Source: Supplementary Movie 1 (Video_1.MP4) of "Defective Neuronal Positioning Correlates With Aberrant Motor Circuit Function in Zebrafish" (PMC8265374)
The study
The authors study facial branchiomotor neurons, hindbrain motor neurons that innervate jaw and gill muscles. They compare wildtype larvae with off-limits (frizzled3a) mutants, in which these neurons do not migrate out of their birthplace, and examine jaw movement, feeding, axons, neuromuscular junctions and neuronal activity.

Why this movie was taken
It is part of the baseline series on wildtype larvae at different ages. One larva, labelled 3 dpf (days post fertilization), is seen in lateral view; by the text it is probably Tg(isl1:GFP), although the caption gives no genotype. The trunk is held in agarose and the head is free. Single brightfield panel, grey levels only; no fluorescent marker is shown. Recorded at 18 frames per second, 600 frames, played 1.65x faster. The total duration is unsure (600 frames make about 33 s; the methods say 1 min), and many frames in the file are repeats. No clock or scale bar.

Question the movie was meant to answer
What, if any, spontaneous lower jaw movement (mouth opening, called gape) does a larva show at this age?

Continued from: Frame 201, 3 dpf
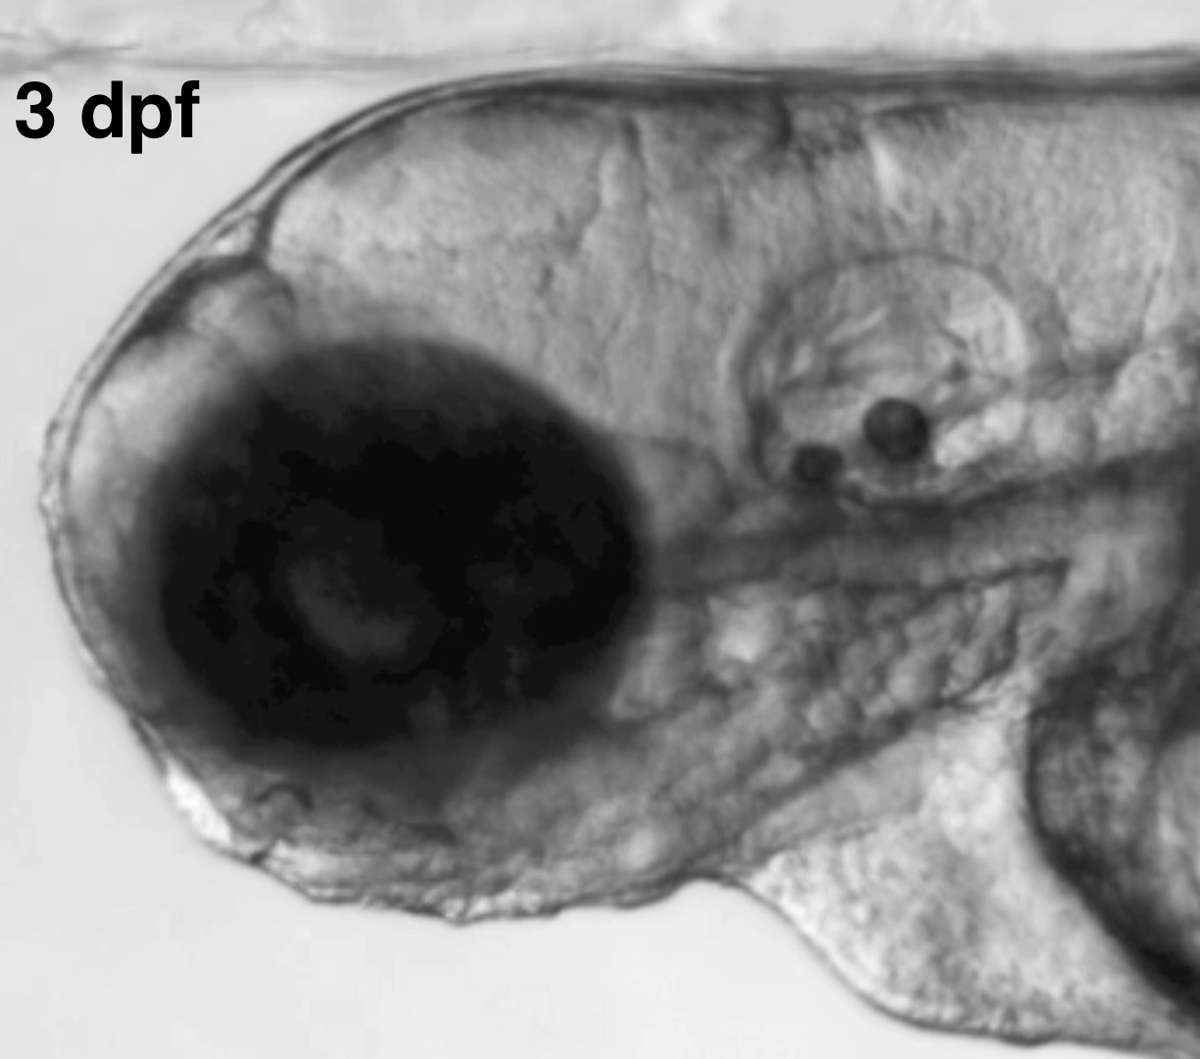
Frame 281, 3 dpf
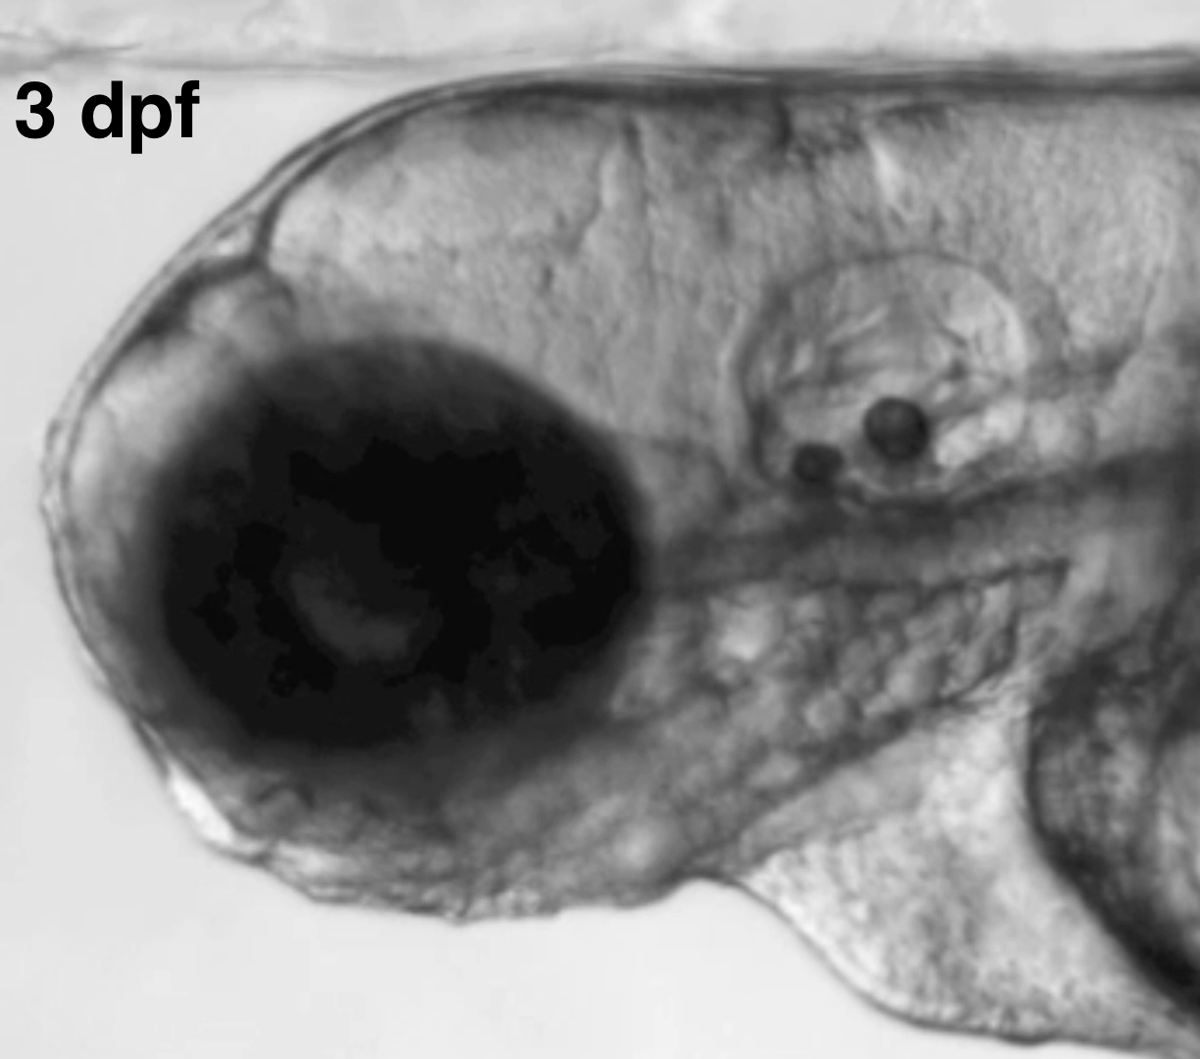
The larva makes five clear excursions and one very slight one in about four seconds, and none opens the mouth. The mouth-floor folds soften and recover four times, with a rest of roughly a second after the third, and at the end the head is displaced again. Each time the cells behind the ear lose definition and dim, while the otoliths and brain creases stay sharp.

Every clear excursion fills one new image and is followed by the resting pose, so I see no evidence for slow settling or stepwise relaxation; an apparently partial recovery is probably a weaker excursion or a different moment of one. The sparing of the ear argues against a uniform focus jump and fits tissue tilting or shifting at some depths only. Repeated contraction of trunk muscle is a plausible cause. The dimming behind the ear lies near the base of the pectoral fin, so fin movement could also contribute, but neither is resolved here.

The ventral jaw edge never drops and the mouth cleft stays closed. The mouth floor could be contracting weakly, but its blurring alone does not show branchiomotor drive to the jaw.

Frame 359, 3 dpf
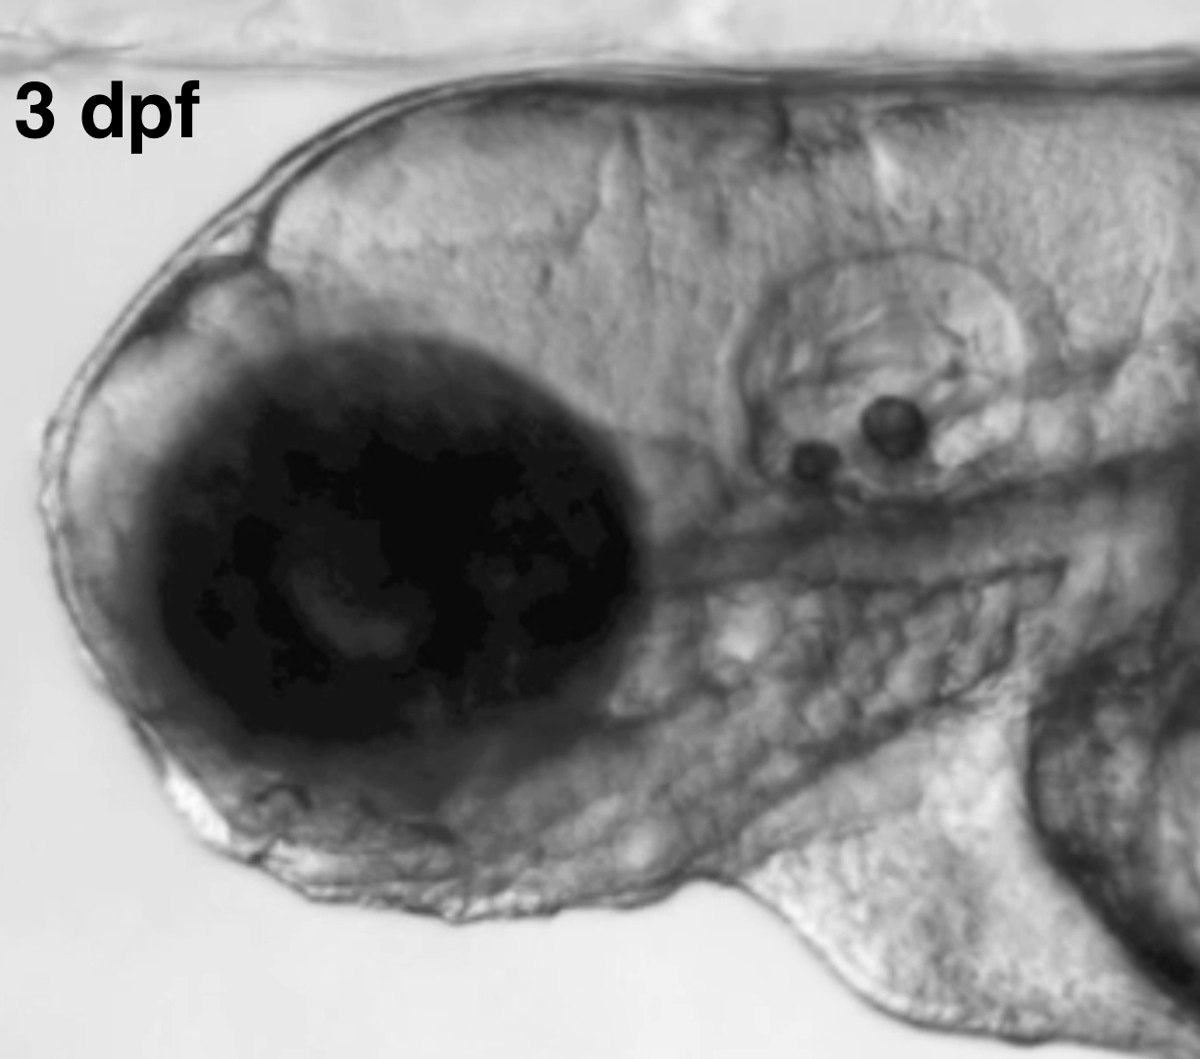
The larva returns from its last excursion, then makes four more in about four seconds, all without a gape. A mild one follows almost at once, then the head rests for about 1.3 seconds, the longest stillness so far. Three further excursions come before the end, where the head is at rest again. In each, the mouth-floor folds and the tissue behind the ear lose definition together while the otoliths stay well defined.

The second of the last three shows a faint displacement in one image and a clearer one in the next, so some excursions may be slower or longer than others, or two weak ones may run together. The joint change at mouth floor, eye and the tissue behind the ear again points to the free head moving, instead of hyoid muscle acting alone, but the driving tissue is not visible and outside disturbance remains possible. The resting eye has crept further dorsally.

The mouth cleft stays closed and the ventral jaw edge does not drop. By this point in the recording, frequent wide gaping looks unlikely, but whether branchiomotor neurons are silent, or fire without opening an immature jaw, cannot be told from brightfield.

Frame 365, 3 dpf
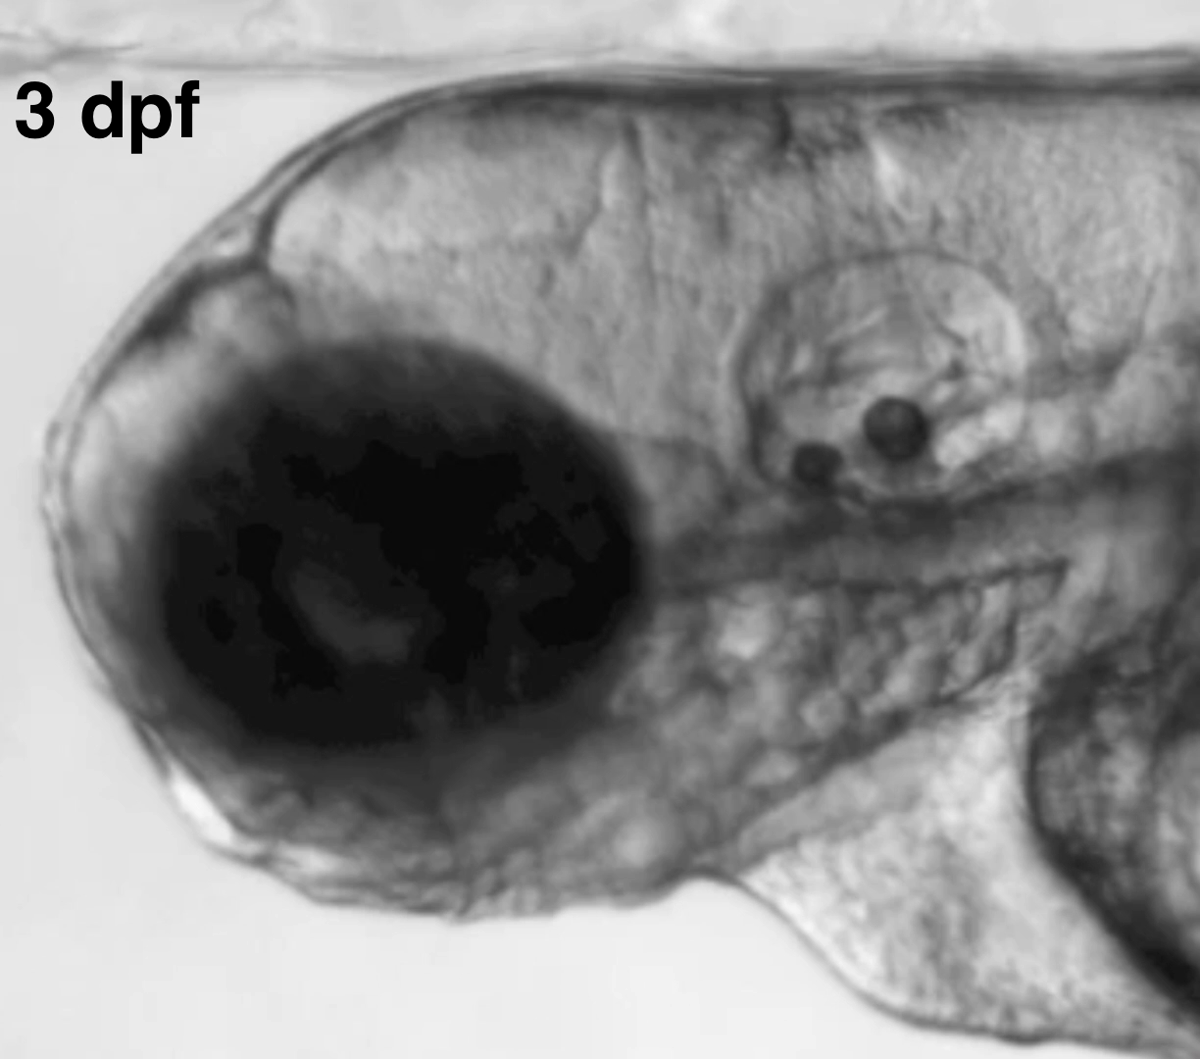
The larva begins another head excursion, again without gaping. Between two successive new images the mouth-floor folds, mouth crease and forehead skin lose definition, the tissue behind the ear dims, and the eye shifts ventrally by about one percent of its length. The otoliths barely move or change. The hind part of the mouth floor lifts very slightly instead of dropping, and the mouth cleft does not open.

This excursion follows the previous one after a single resting image, so the movement keeps recurring at short intervals, and a rhythmic cause deserves weight. The heart is one candidate: at 72 hours zebrafish hearts beat about 171 times a minute (PMC13262856). Sampled about three times a second, so fast a steady beat should appear as slow waxing and waning, whereas this movement tends to alternate between successive images; a slower heart is not excluded. Repeated trunk, fin or mouth-floor contraction is also possible, and this recording cannot separate them.

Branchiomotor drive to the jaw is still not shown.

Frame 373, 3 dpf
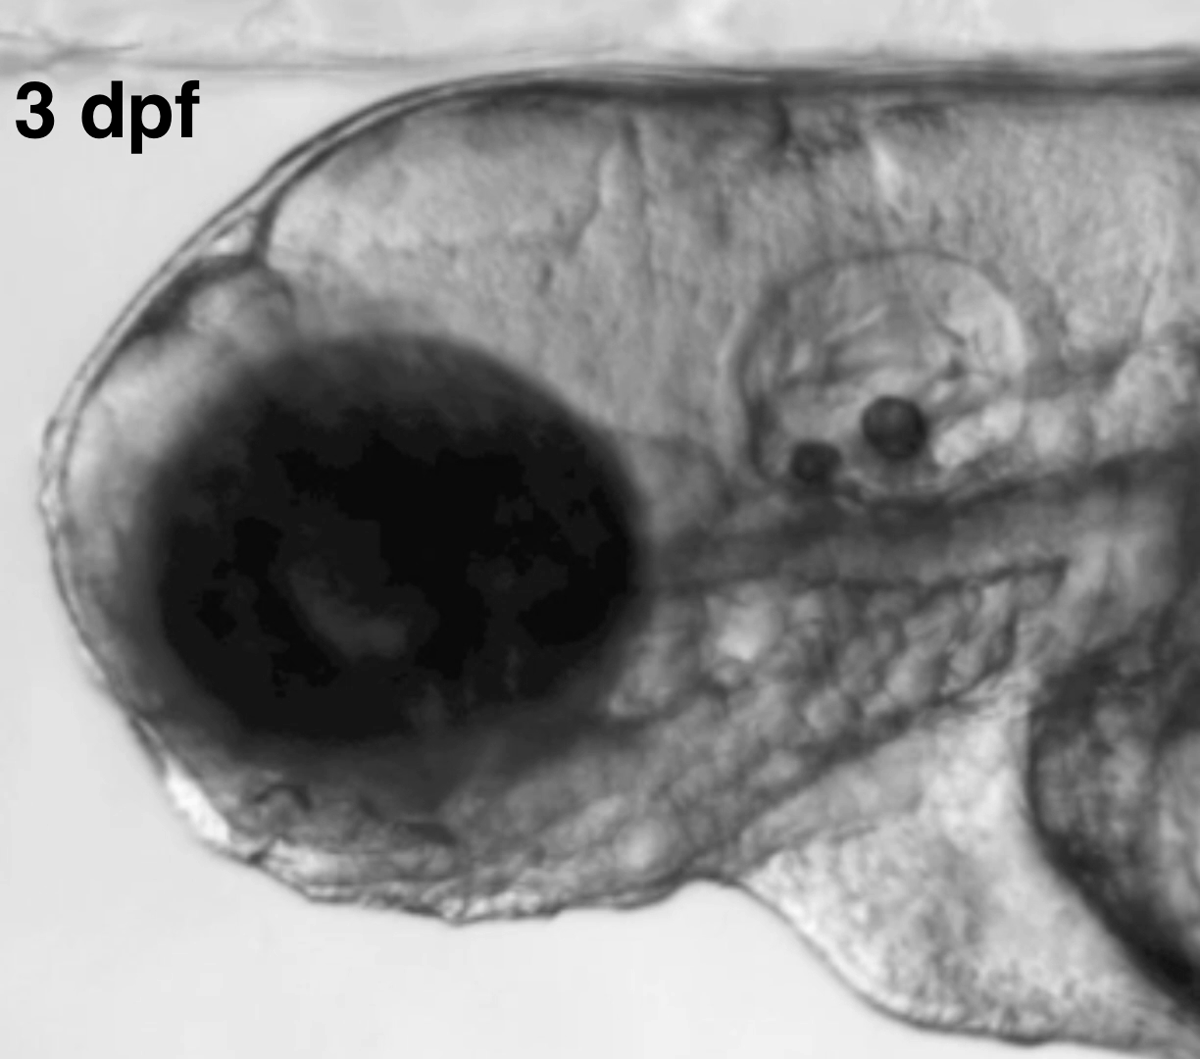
The larva ends its latest excursion and returns almost to its resting pose without gaping. The displaced pose again occupies one new image, so the whole movement out and back took well under a second. The eye and front of the head move slightly dorsally and rostrally. The mouth-floor folds, forehead skin, arch tissue and cells behind the ear become crisp together, while the otoliths shift only slightly. The mouth cleft stays closed, and the hind part of the mouth floor sinks back to its resting line.

A short muscle contraction followed by elastic recoil could explain so quick a recovery, as could active contraction of opposing muscle, or an outside jolt to the preparation. Because regained definition extends from forehead to the tissue behind the ear, the sharper mouth floor probably reflects movement of the free head in depth and not hyoid contraction alone. Branchiomotor drive strong enough to open the jaw remains unshown.

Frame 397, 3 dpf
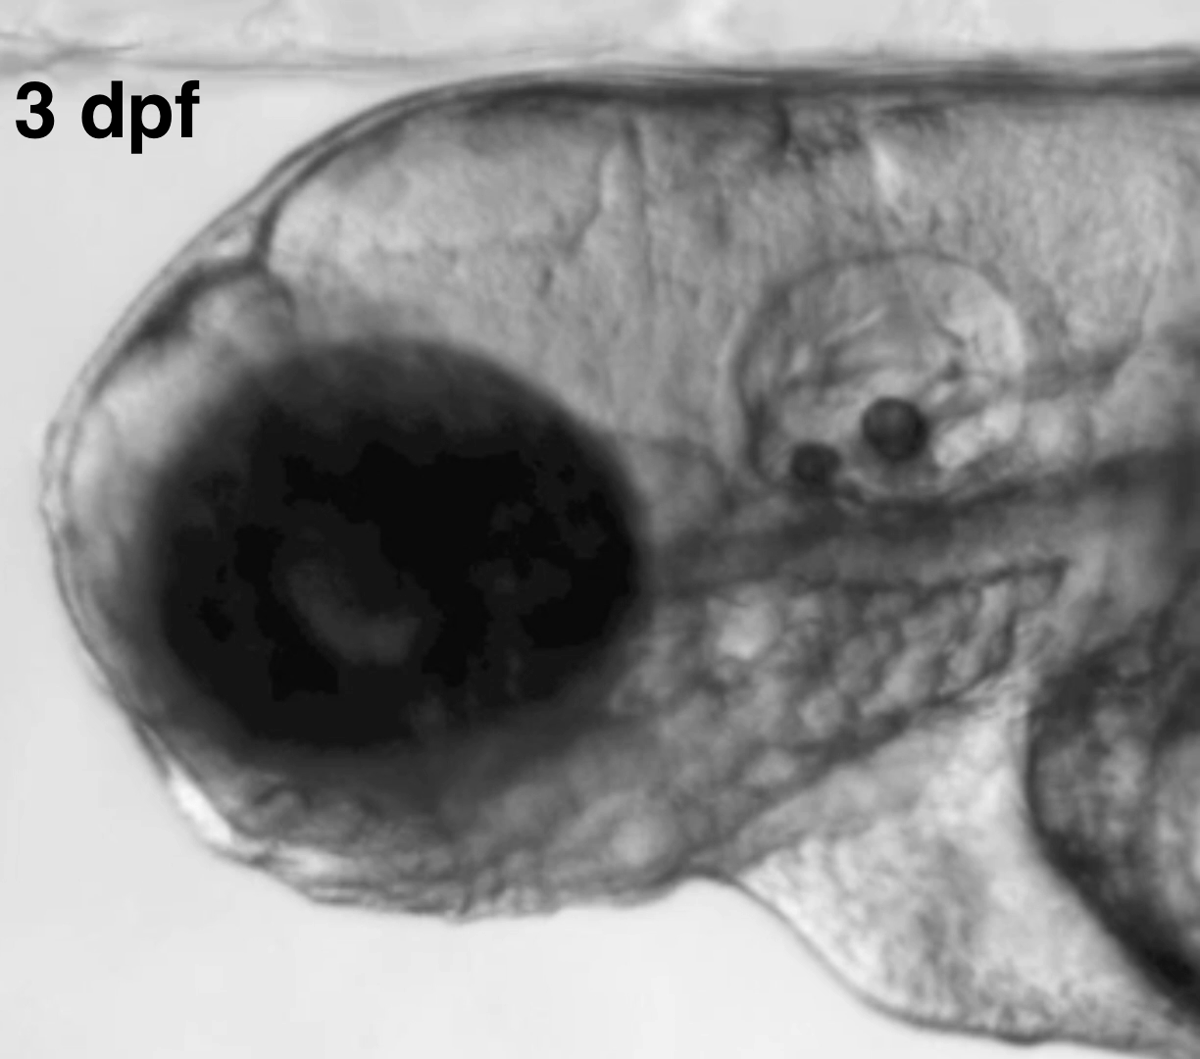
The larva rests, probably for about a second, then starts another abrupt excursion at the very end, again without gaping. The mouth-floor folds, mouth crease and cells behind the ear lose definition together, and the eye slips slightly ventrally, covering some of the arch tissue at its edge. The hind part of the mouth floor lifts very slightly instead of dropping, and no gap opens at the mouth.

The otoliths and brain creases stay almost in place and well defined, so a uniform focus jump explains this poorly. A small roll or swing of the free head fits better, because the eye bulges laterally and lies far from the held trunk, and would be displaced more than the ear. Uneven contraction of left and right trunk muscle could produce it, though fin or mouth-floor muscle, a true eye rotation or outside disturbance may contribute.

A second of rest after a run of closely spaced excursions suggests that the movement is irregular or comes in bouts, though sparse sampling could hide brief ones. Branchiomotor output still produces no visible jaw opening, which does not show that those neurons are silent.

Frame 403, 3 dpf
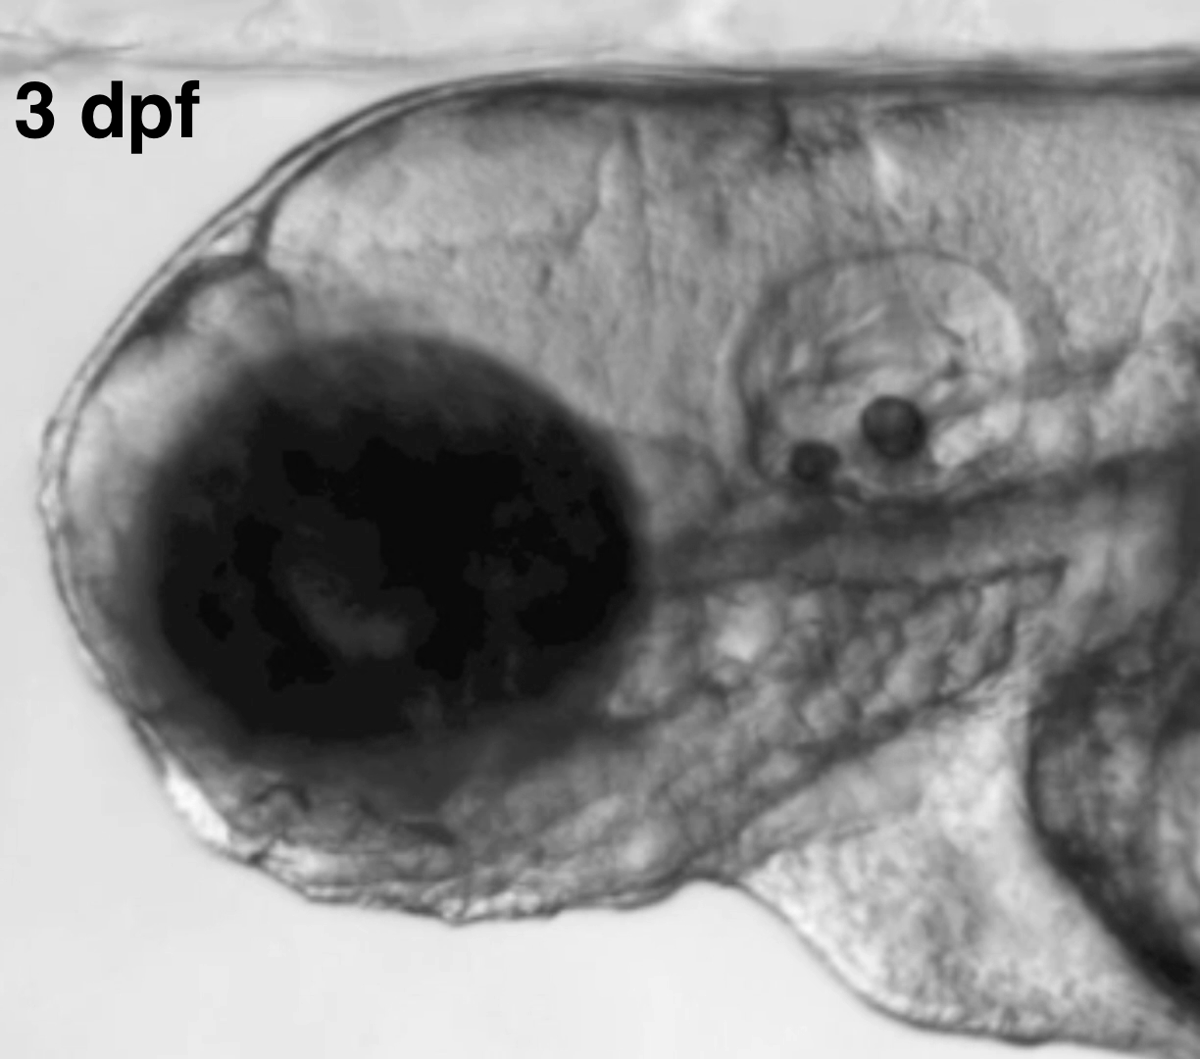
The larva returns to its resting pose after a brief excursion, still without gaping. The displaced pose fills one new image, so the excursion lasted a fraction of a second. The eye moves slightly dorsally, uncovering arch tissue and a dark sliver of the mouth floor, possibly a pigment cell, while the otoliths barely move.

The mouth floor, forehead skin and cells behind the ear all sharpen together. A pure roll should not bring dorsal and ventral tissue into focus alike, so a small sideways swing of the front of the head, carrying it in depth about a point near the ear, now seems at least as plausible. A short contraction of trunk muscle with elastic recoil could make such a swing, but the muscle is not visible and an outside jolt remains possible.

The mouth cleft stays closed, and the slightly lifted hind part of the mouth floor falls back only as far as its resting line, so branchiomotor drive remains unshown.

